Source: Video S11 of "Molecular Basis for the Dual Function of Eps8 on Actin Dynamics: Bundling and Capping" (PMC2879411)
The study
Eps8 can cap the barbed ends of actin filaments and can bundle filaments. The authors map the parts of the protein involved, make point mutants aimed at one activity or the other, and test them in vitro, in cultured cells and in C. elegans.

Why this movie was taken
It is one of a set comparing Eps8 versions in living eps8-null mouse embryo fibroblasts. Cells were co-microinjected with Myc-tagged PI(4,5) kinase, used to produce PIP2-rich vesicles whose actin-based movement can be tracked, Lifeact-Cherry, and a GFP-tagged Eps8 version or GFP alone. Here it is Eps8-Δcap, with two changes in helix H1 (V689D, L693D) designed to disrupt capping. Only Lifeact-Cherry (red, labels filamentous actin) is shown; GFP is not. Single panel, spinning disk confocal, 100x objective. Frames every 3.3 to 7.1 s (exact interval for this file not given), about 5 min stated in total, though the file's frame count does not fit this well. No clock or scale bar visible in the frames supplied.

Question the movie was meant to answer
In cells with this Eps8 mutant, do actin-associated PIP2-rich vesicles move, and if so how, and how fast?

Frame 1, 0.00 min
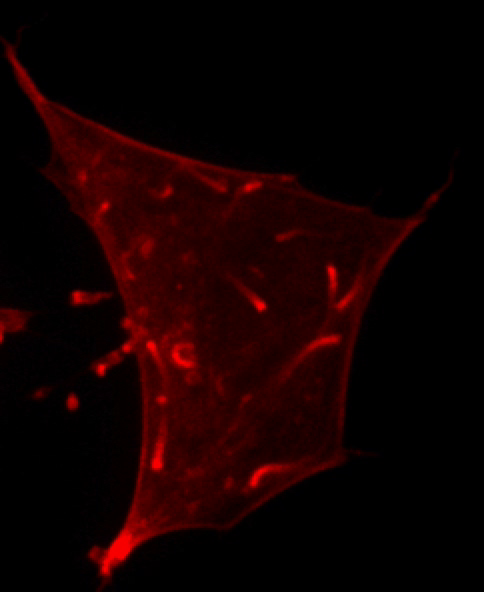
This eps8-null fibroblast is building actin comets, probably on PIP2-rich vesicles produced by the extra PI(4,5) kinase. In other work, PIP2 on such vesicles helps recruit N-WASP, which activates Arp2/3 to nucleate branched filaments at the membrane. Barbed ends growing against the vesicle push it forward, while older filaments fall behind as a tail and disassemble. Capping proteins normally keep growth short and focused at the surface, and Eps8 can contribute to that. Here the cell has only Eps8-Δcap, designed to lose capping, so the experiment asks whether propulsion still works without that activity, with other cappers such as CapZ presumably still present.

Lifeact already marks many comets in the cytoplasm, each densest at one end and fading along a straight or curved tail several times longer than it is wide. That gradient fits fresh assembly at the head and loss of older filaments behind, and predicts movement bright end first, though one frame cannot show it. A ring of F-actin near the cell's side may be actin coating a larger vesicle or a tightly curled tail. Thin actin cables line the concave edges between the tapered corners, suggesting a contractile cell held at those corners, with few thick stress fibres inside. The vesicles themselves are unlabelled.

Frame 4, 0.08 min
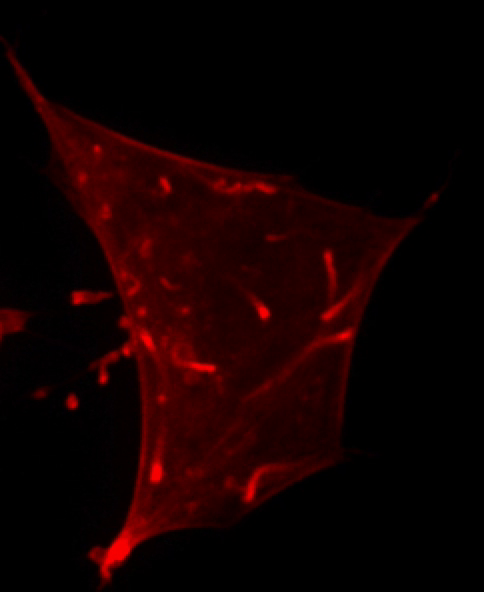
The actin comets are propelling their vesicles, so losing Eps8's capping activity does not abolish this movement here. Many comets advance dense end first, as predicted: heads move toward the cell edge, deeper into the cytoplasm and along the concave borders, so no common flow carries them. Where tails bend, near two edges, the bends stay nearly in place while the heads move on, suggesting that new filaments assemble at the vesicle and push against an older network held by the cytoplasm.

The ring is now better explained as a tightly curled tail: a comet has straightened out of it, leaving a fading loop behind. Its fading suggests filament disassembly, though a slight focus change could contribute. Uneven pushing across the vesicle could produce such turns. Step lengths differ, with this comet among the farthest travelled and others barely shifting, probably reflecting local actin assembly or drag. All visible change falls within one image step of about 5 s, so heads can be compared with each other, but without a scale bar their absolute speeds stay unknown.

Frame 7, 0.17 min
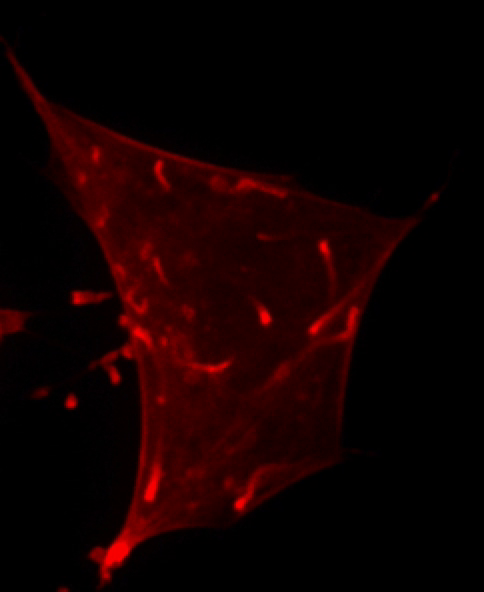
The vesicles keep moving under actin propulsion, and the cell's boundary now appears to steer one of them. The comet that was heading into the side edge has turned sharply and runs along it, its tail still marking the corner. The membrane and cortical actin probably blocked its path, so continued assembly drove the head sideways, although uneven pushing could also turn it. The comet that left the loop also curves, without meeting an edge, and its tip is now dimmer than the segment behind, perhaps from weaker assembly or a tilt out of focus.

Assembly and disassembly seem balanced differently in each comet. In the central cytoplasm a head barely advances while its tail shortens, so older filaments are being lost faster than its slow movement replaces them. Near the upper edge, by contrast, a short comet has lengthened as its head moved toward that edge. Old tail along the long diagonal track is fading, consistent with filament turnover continuing without Eps8 capping.

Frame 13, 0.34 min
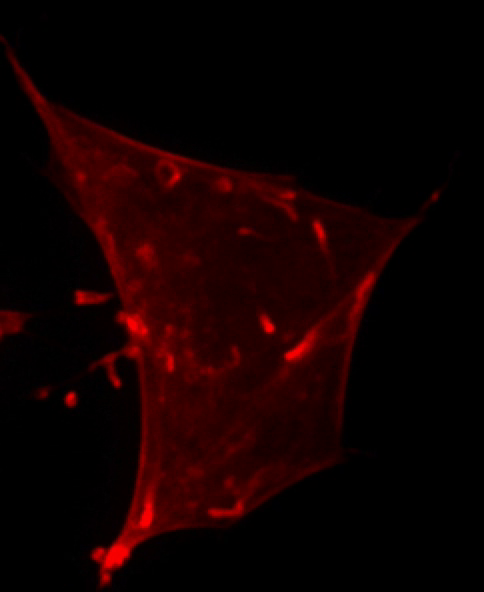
The vesicles keep being propelled, and two more now turn at the cell's edges, which supports the idea that the boundary can redirect actin-driven movement. At the lower edge, a head has turned sharply and runs along the border, leaving its bent tail in place. The comet already following the side edge advances along it. Near the upper edge, a short comet hooks round and then closes into a ring, showing directly that a turning comet can make one. The border may have started that turn, but its tightness suggests lopsided pushing across the vesicle.

The curved comet that left the earlier loop has faded to broken remnants with a weak hooked tip, so disassembly probably now outpaces assembly there, although its head may also have left the focal plane. By contrast, the diagonal comet keeps a dense, lengthening front as it moves inward, so assembly stays strong on some vesicles without Eps8 capping.

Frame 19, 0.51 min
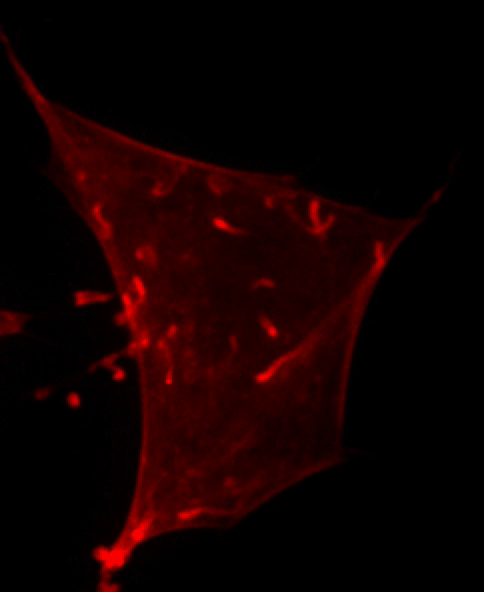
The vesicles keep moving without Eps8 capping, and assembly is strengthening on some. A faint comet in the upper cytoplasm becomes much denser at its head as it advances, while another appears deeper inside and grows into an arc, either from newly activated nucleation or by entering the focal plane.

The ring near the upper edge was only a temporary turn: its comet has run out inward and the loop behind is fading. The side-edge comet follows the border, then turns inward near the corner, so the boundary deflects vesicles without holding them. Near the upper edge, a curved comet sweeps across another's tail and both keep going, so the older network is no firm barrier, though they may lie at different depths.

The diagonal and lower-edge comets also advance, the latter losing its bent tail as older filaments disassemble. One central comet barely moves despite its dense head, so actin assembly alone does not guarantee fast propulsion.

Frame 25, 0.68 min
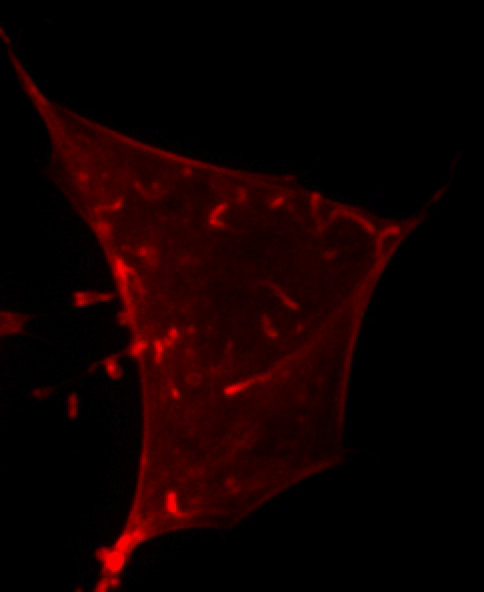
The vesicles keep being propelled, but force direction changes sharply even far from any border. The upper cytoplasmic comet that had just become denser swells at its head, then drives off at a steep angle, leaving a V whose older arm fades. With no edge in its way, assembly probably became lopsided on the vesicle, although a local obstacle or second comet is possible. The lower-edge comet likewise bends away from the border into the cytoplasm, while the one that crossed another's tail arches beneath the upper edge toward the side corner. Another comet, which had been running down beside the opposite side edge since the start, reaches the dense F-actin of the lower corner and merges with it, so vesicles can gather in that tapering process.

The newer arc lengthens into a travelling comet as its oldest part dims, so its actin is turning over. The diagonal comet still advances with a dense front. The slow central comet has instead lost density at its head, suggesting its assembly is now weakening, unless it is leaving focus. Eps8 capping is therefore dispensable for sustained travel on some vesicles here.

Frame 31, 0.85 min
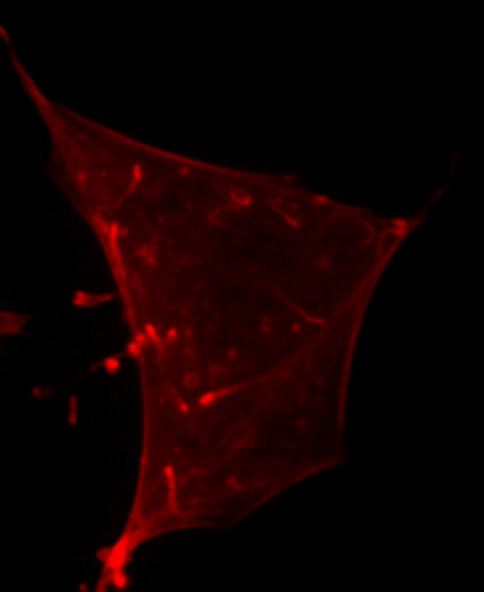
Propulsion continues on several vesicles, but the actin engines are diverging. The comet that made the V ran toward the upper edge, then curled into a tight hook while the V faded behind it, so its lopsided pushing probably persists. A short neighbouring comet hooked round and now travels inward. Near the opposite end of the upper edge, another made most of its run early, then slowed as its head became denser. This would fit assembly continuing against greater resistance, perhaps from the cortex, though a focus change could also brighten it.

The diagonal comet advances steadily with a dense head and fading tail, and the lower-edge comet has straightened into the cytoplasm, its bent tail nearly gone. The slow central comet has shrunk to a faint spot, supporting weakening assembly, or departure from focus. The newer arc still travels but is thinner and dimmer at its head, so motion does not require the densest actin.

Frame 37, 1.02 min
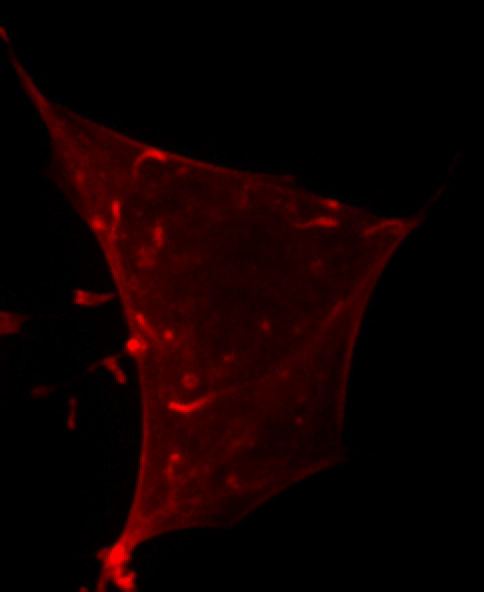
The vesicles keep being pushed, and the upper edge deflects one of them. The comet I described as slowing near that edge was not stalled by resistance. It reached the border, turned and now runs along it with a dense front, leaving a bent tail. At the far end of the same edge, the side-edge comet has curled into the cell's upper corner and now doubles back out of it, so even a tapering corner does not trap a vesicle. The inward-moving neighbour swings parallel to the edge without touching it and becomes denser, so lopsided assembly or a local obstacle is likelier there. The diagonal comet curves slightly at its head while its tail keeps fading, consistent with continued turnover.

Other actin engines weaken. The tight hook opens into a faint streak that almost disappears, and the lower-edge comet advances little as its head bends and its tail breaks up. Net disassembly could explain both, as could departure from focus. The dim newer arc has nevertheless reached the actin strands just inside the side edge and turned along them. Deep to the opposite edge, a new F-actin spot appears and lengthens almost in place, perhaps new nucleation or a comet entering focus.

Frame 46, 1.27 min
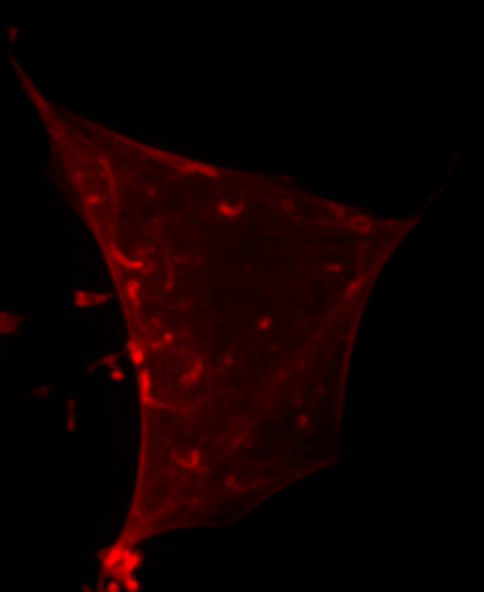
The vesicles keep being propelled, and the diagonal comet now joins those deflected by the cell boundary. Its head reaches the side edge, turns almost at a right angle and runs along it, leaving the tail bent behind. The comet that reversed out of the upper corner does the same at the opposite edge: it runs straight to the border, then turns along it. Along the upper edge one comet still follows the border, while the one swinging parallel to it nears the corner and ends in a small loop, so confinement and lopsided pushing both still shape the tracks.

Near the side edge, a small F-actin ring fills into a dense spot, then elongates into a short curved body. This resembles symmetry breaking, known from actin-driven beads, where a surrounding shell opens and assembly wins on one side (PMC2738636), but a tight loop or changing depth could look similar. A new spot in the upper cytoplasm also lengthens and curls, from fresh nucleation or entry into focus.

I previously read the lower-edge comet as weakening, but its head has brightened and turned again, so assembly there persists. The slow central comet also regains density, but now as a tailless spot that stays put. A thin inward-moving comet advances, then dims, probably as disassembly overtakes assembly.

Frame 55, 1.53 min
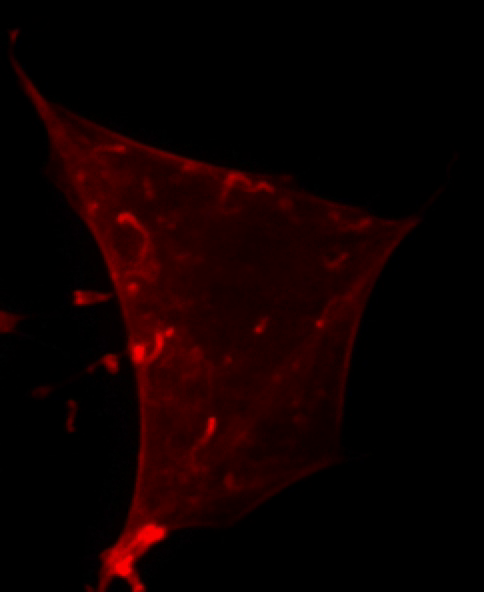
The vesicles keep being propelled, and the cell edge still redirects them without trapping them. The diagonal comet runs along the side edge until it meets a dense F-actin patch, then turns back into the cytoplasm while its bent tail fades. The patch probably blocked it, though lopsided pushing could also turn it. Near the opposite edge, the comet that had come back from the upper corner peels inward too, its head now a spot on a thin tail. The curled upper-cytoplasm comet straightens, reaches the upper border and bends there, close to another comet, so their paths are hard to separate.

The lower-edge comet drives inward with a dense head, confirming strong assembly, and dense actin at the lower corner extends into the cell body, perhaps as a bundle of comets. Another comet near the side edge arcs into a wide hook.

The short curved body I likened to symmetry breaking thins into a faint crescent and breaks up without driving off, leaving a small diffuse patch near one end. That reading is now weaker: the shell may have opened without assembly winning on one side.

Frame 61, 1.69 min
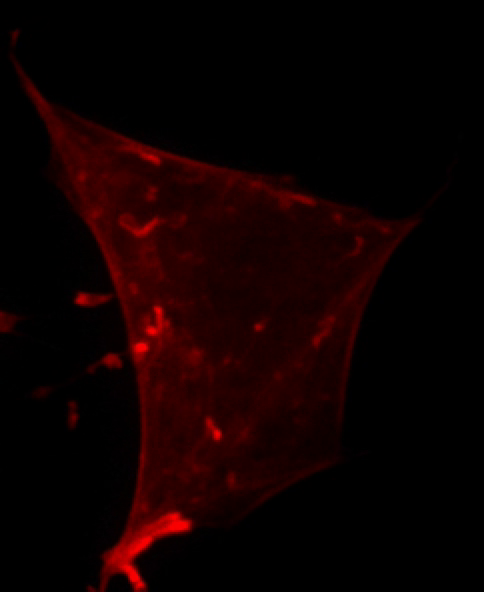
The vesicles keep being propelled, but several now turn back on themselves far from any border, strengthening the case that pushing across a vesicle can become lopsided. The lower comet, which was driving inward, first stops gaining ground and compacts into a short dense body. Its head then heads off in nearly the opposite direction while the old tail fades. The wide-hooked comet does much the same: it doubles back, then curves into a U, and its earlier arc almost disappears. A local obstacle could also cause either turn.

The upper-edge comets slide along the border and straighten, so the boundary still guides them. The comet I described as leaving the dense side-edge patch has instead curled up beside it.

At the lower corner, the dense actin lengthens steadily into the cell body and its front splits into parallel strands. This fits several comets advancing side by side, or filaments growing in a bundle, perhaps helped by Eps8-Δcap if it still bundles.

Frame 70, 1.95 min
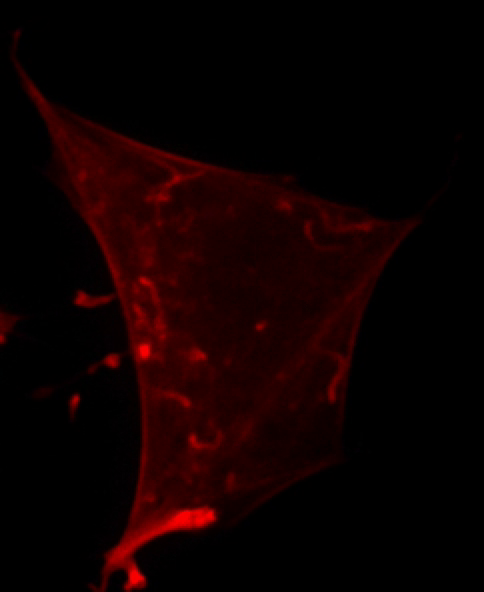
The vesicles keep being propelled, and one comet now shows that lopsided pushing can persist. In the lower cytoplasm, its head turns down, then sideways, then back up, always in the same sense and far from any border, leaving a U-shaped tail. A chance obstacle would less readily explain such continued turning, so assembly probably remains stronger on one flank of the vesicle.

The comet that came back from the upper corner and peeled inward now turns sharply outward, reaches the side edge again and follows it, its tail bent where it met the border. One vesicle can therefore keep its engine running through several deflections. Near the upper corner, one comet peels off the edge and swings toward the corner, while a neighbour runs inward and curls back. Near the opposite side edge, a faint streak lengthens inward, from new nucleation or a comet entering focus, as the curled comet above it breaks up.

The dense lower-corner actin still advances at its blunt front, so assembly there probably continues. The central spot, the remnant of the slow comet, hardly moves, perhaps because its assembly is balanced around the vesicle or the vesicle is tethered.

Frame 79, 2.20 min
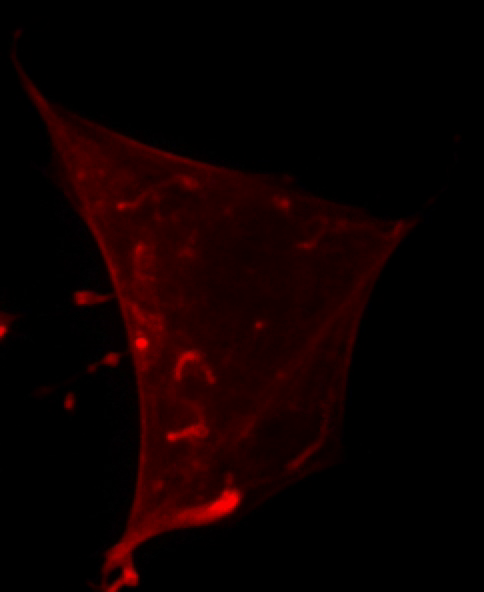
The vesicles keep being propelled, and two comets now meet in the lower cytoplasm. The U-shaped one turns once more in the same sense, supporting persistent lopsided pushing, just as the inward streak reaches it. A single dense head then drives back toward the side edge while both old tracks fade. Collision may have redirected one vesicle, but unlabelled vesicles at uncertain depths leave its identity open.

Just above, assembly strengthens abruptly: a diffuse F-actin patch becomes dense, then opens into an arch, probably as a vesicle begins moving or a curved comet enters focus.

The side-edge comet follows the border to the lower side corner and bends back along the lower edge, again deflected rather than trapped. The dense lower-corner actin advances and curves inward while its base dims. That favours a travelling mass of comets, assembling in front and disassembling behind, over a bundle simply elongating from the corner. The central spot still hardly moves.

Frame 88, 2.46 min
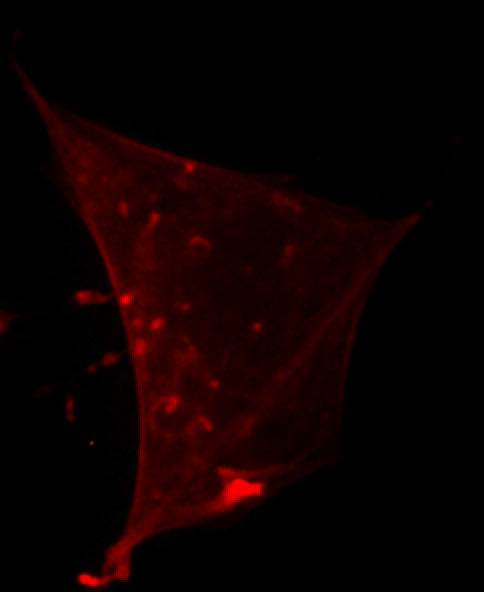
The vesicles keep being propelled, and the two comets that met in the lower cytoplasm now separate into two heads. That makes it likelier that both vesicles survived the encounter. One runs toward the side edge, curves back before reaching it, and hooks into its own nearly closed loop, fitting persistent lopsided pushing. The other emerges from the meeting point as a small arch while the shared track fades.

The larger arch above first lengthens along one arm, then breaks into remnants with a spot at the far end. Net disassembly has probably taken over, though a head may have left focus or joined the loop.

The lower-edge comet leaves the border and slides past the dense lower-corner mass, so that mass does not stop it. The mass itself advances, compacts and sends a short point forward as its rear fades, further supporting a travelling group of comets rather than an elongating bundle. The central spot stays put, so its assembly still yields no net movement.

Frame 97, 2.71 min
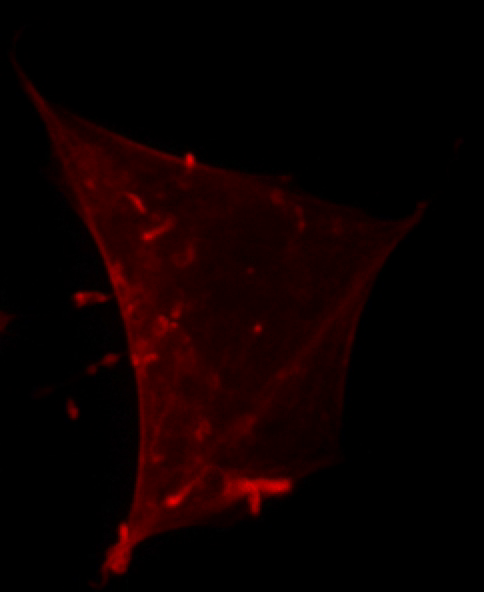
The vesicles keep being propelled, and the dense lower-corner mass now resolves into separate comets. One drives along the lower edge while another breaks off almost at right angles and heads out toward the border, as the shared base fades. This strongly supports several independently pushed vesicles rather than one elongating bundle.

The comet that slid past the mass hooks round and runs toward the lower corner with a dense head. The looped comet escapes its loop, travels down beside the side edge, then fades to a spot, so lopsided pushing there was temporary. The small arch instead curls up and dims.

At the upper edge, a spot lengthens outward and bulges past the border, so actin force can probably deform the membrane as well as be deflected by it. In the upper cytoplasm, two spots curl, then elongate into comets, probably as assembly breaks symmetry. Dense actin in the lower corner's process shifts back toward the cell body, through comets reversing or the process retracting. The central spot remains nearly still.

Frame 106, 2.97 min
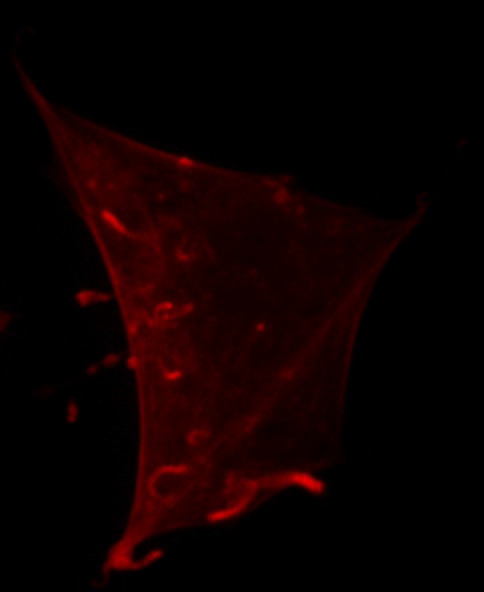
The vesicles keep being propelled, and the dense lower-edge mass now finishes separating into two comets, confirming independent engines. One drives along the border, then bends outward with a dense head and sits in a bulge of the edge. The other, first aimed straight at the border, turns and follows it the opposite way. Their shared base fades, so the border yields to one comet and deflects the other.

At the lower corner, a hooked F-actin finger grows out of the process and lengthens beyond the cell's outline. This favours comets reversing over retraction as the reason its actin shifted earlier, and probably means one is pushing out a tube of membrane. The upper-edge bulge instead flattens, perhaps as assembly weakens and membrane tension pushes back.

The comet that was heading for the lower corner swings through a U-turn before touching the side edge, fitting lopsided pushing. In the upper cytoplasm, two tracks meet in a V, but only one dense head leaves, so one vesicle may have lost its actin or left focus. The central spot stays put.

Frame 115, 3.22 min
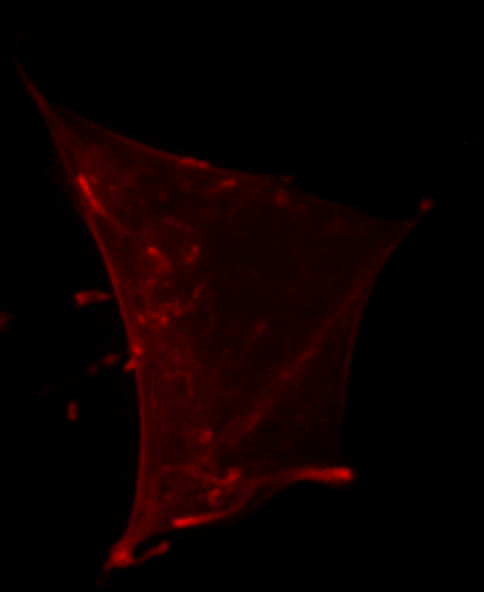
The vesicles keep being propelled, and the membrane now seems to straighten the lower-edge comet that was bulging outward. As its dense head drives on past the cell's corner, its shaft swings from an outward angle into line with the border. Earlier bends stayed in place as heads moved on, so this sideways shift probably reflects membrane or cortical tension. Its sibling runs steadily the opposite way along the same edge.

The comet that made the U-turn advances inward to the siblings' fading base, where its front hooks and brightens as its loop thins, probably from lopsided pushing or contact with that network. In the upper cytoplasm, the dense-headed comet reaches the side edge and lines up along it.

Elsewhere, disassembly wins: a small comet turns at a right angle, then fades along its whole length, and the long-stationary central spot dims to about half its earlier contrast. This vesicle travelled slowly at first, then stalled, and its F-actin is now probably being lost where it stopped, although focus could contribute. An F-actin ring nearer the lower edge compacts into a spot.

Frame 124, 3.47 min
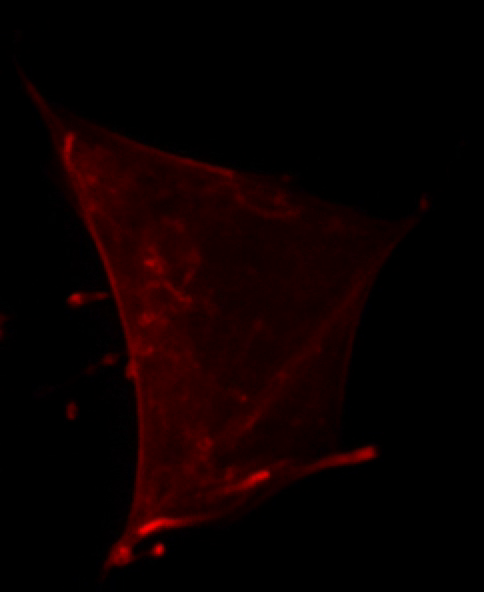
The vesicles keep being propelled, and the lower-edge comet now pushes well beyond the cell's corner. Its shaft swings further until it and the border form one nearly straight line, which supports membrane or cortical tension aligning it as assembly drives the head outward. Its sibling travels the opposite way along the border and bends toward the lower corner's process, where the F-actin finger has shortened to a dense bulb on a thin stalk. Probably its tail disassembled faster than it was renewed, or tension pulled the tip back.

At the siblings' old base, the hooked front curls into an arch and fades, while a small curved body beside it straightens and drives off with a dense head. Assembly there probably shifted to one side and became productive.

The upper side-edge comet follows the border toward its corner, then kinks at the head. Near the upper edge, another comet turns inward and lengthens into an arc, but dims as it goes, so disassembly is probably gaining. The long-stationary central spot has almost gone, supporting loss of its actin without travel.

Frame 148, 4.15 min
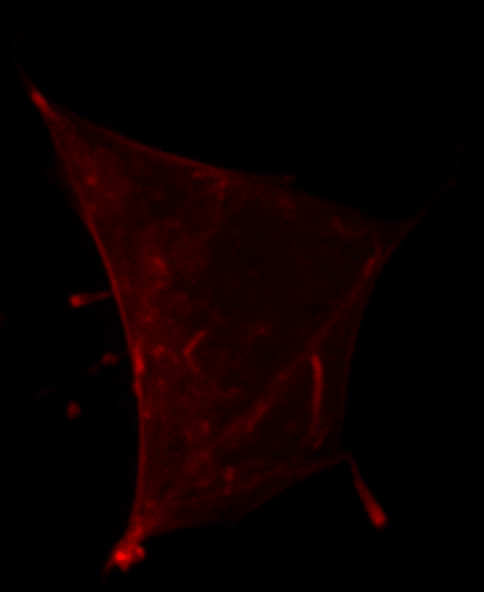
The vesicles keep being propelled, and a faint F-actin spot beside the diagonal cable becomes a moving comet. It brightens, elongates toward the side edge, then turns sharply upward and doubles back, as assembly probably shifts around the vesicle. It starts well away from the long-stationary central spot, which stays in place and recovers slightly, so its actin was not wholly lost.

The comet protruding beyond the cell's corner keeps growing, its reach past the corner more than doubling, so assembly probably still pushes its dense tip. Meanwhile it tilts a little further upward, then swings about 85° the other way, pivoting at its base until it points steeply outward. This weakens my idea that tension was aligning it. A stiff, actin-filled membrane tube swinging on a flexible base fits better, whether moved by uneven assembly, tension or surrounding fluid.

The dense-headed comet from the siblings' old base curves inward before reaching that corner and runs parallel to the side edge. Beneath the upper edge, another comet zigzags past the upper corner and turns down along the side edge. Two others enter the upper and lower corner processes, where the short finger folds into a dense cluster. Another crosses the upper cytoplasm, bends at the edge and fades, so turnover also continues.

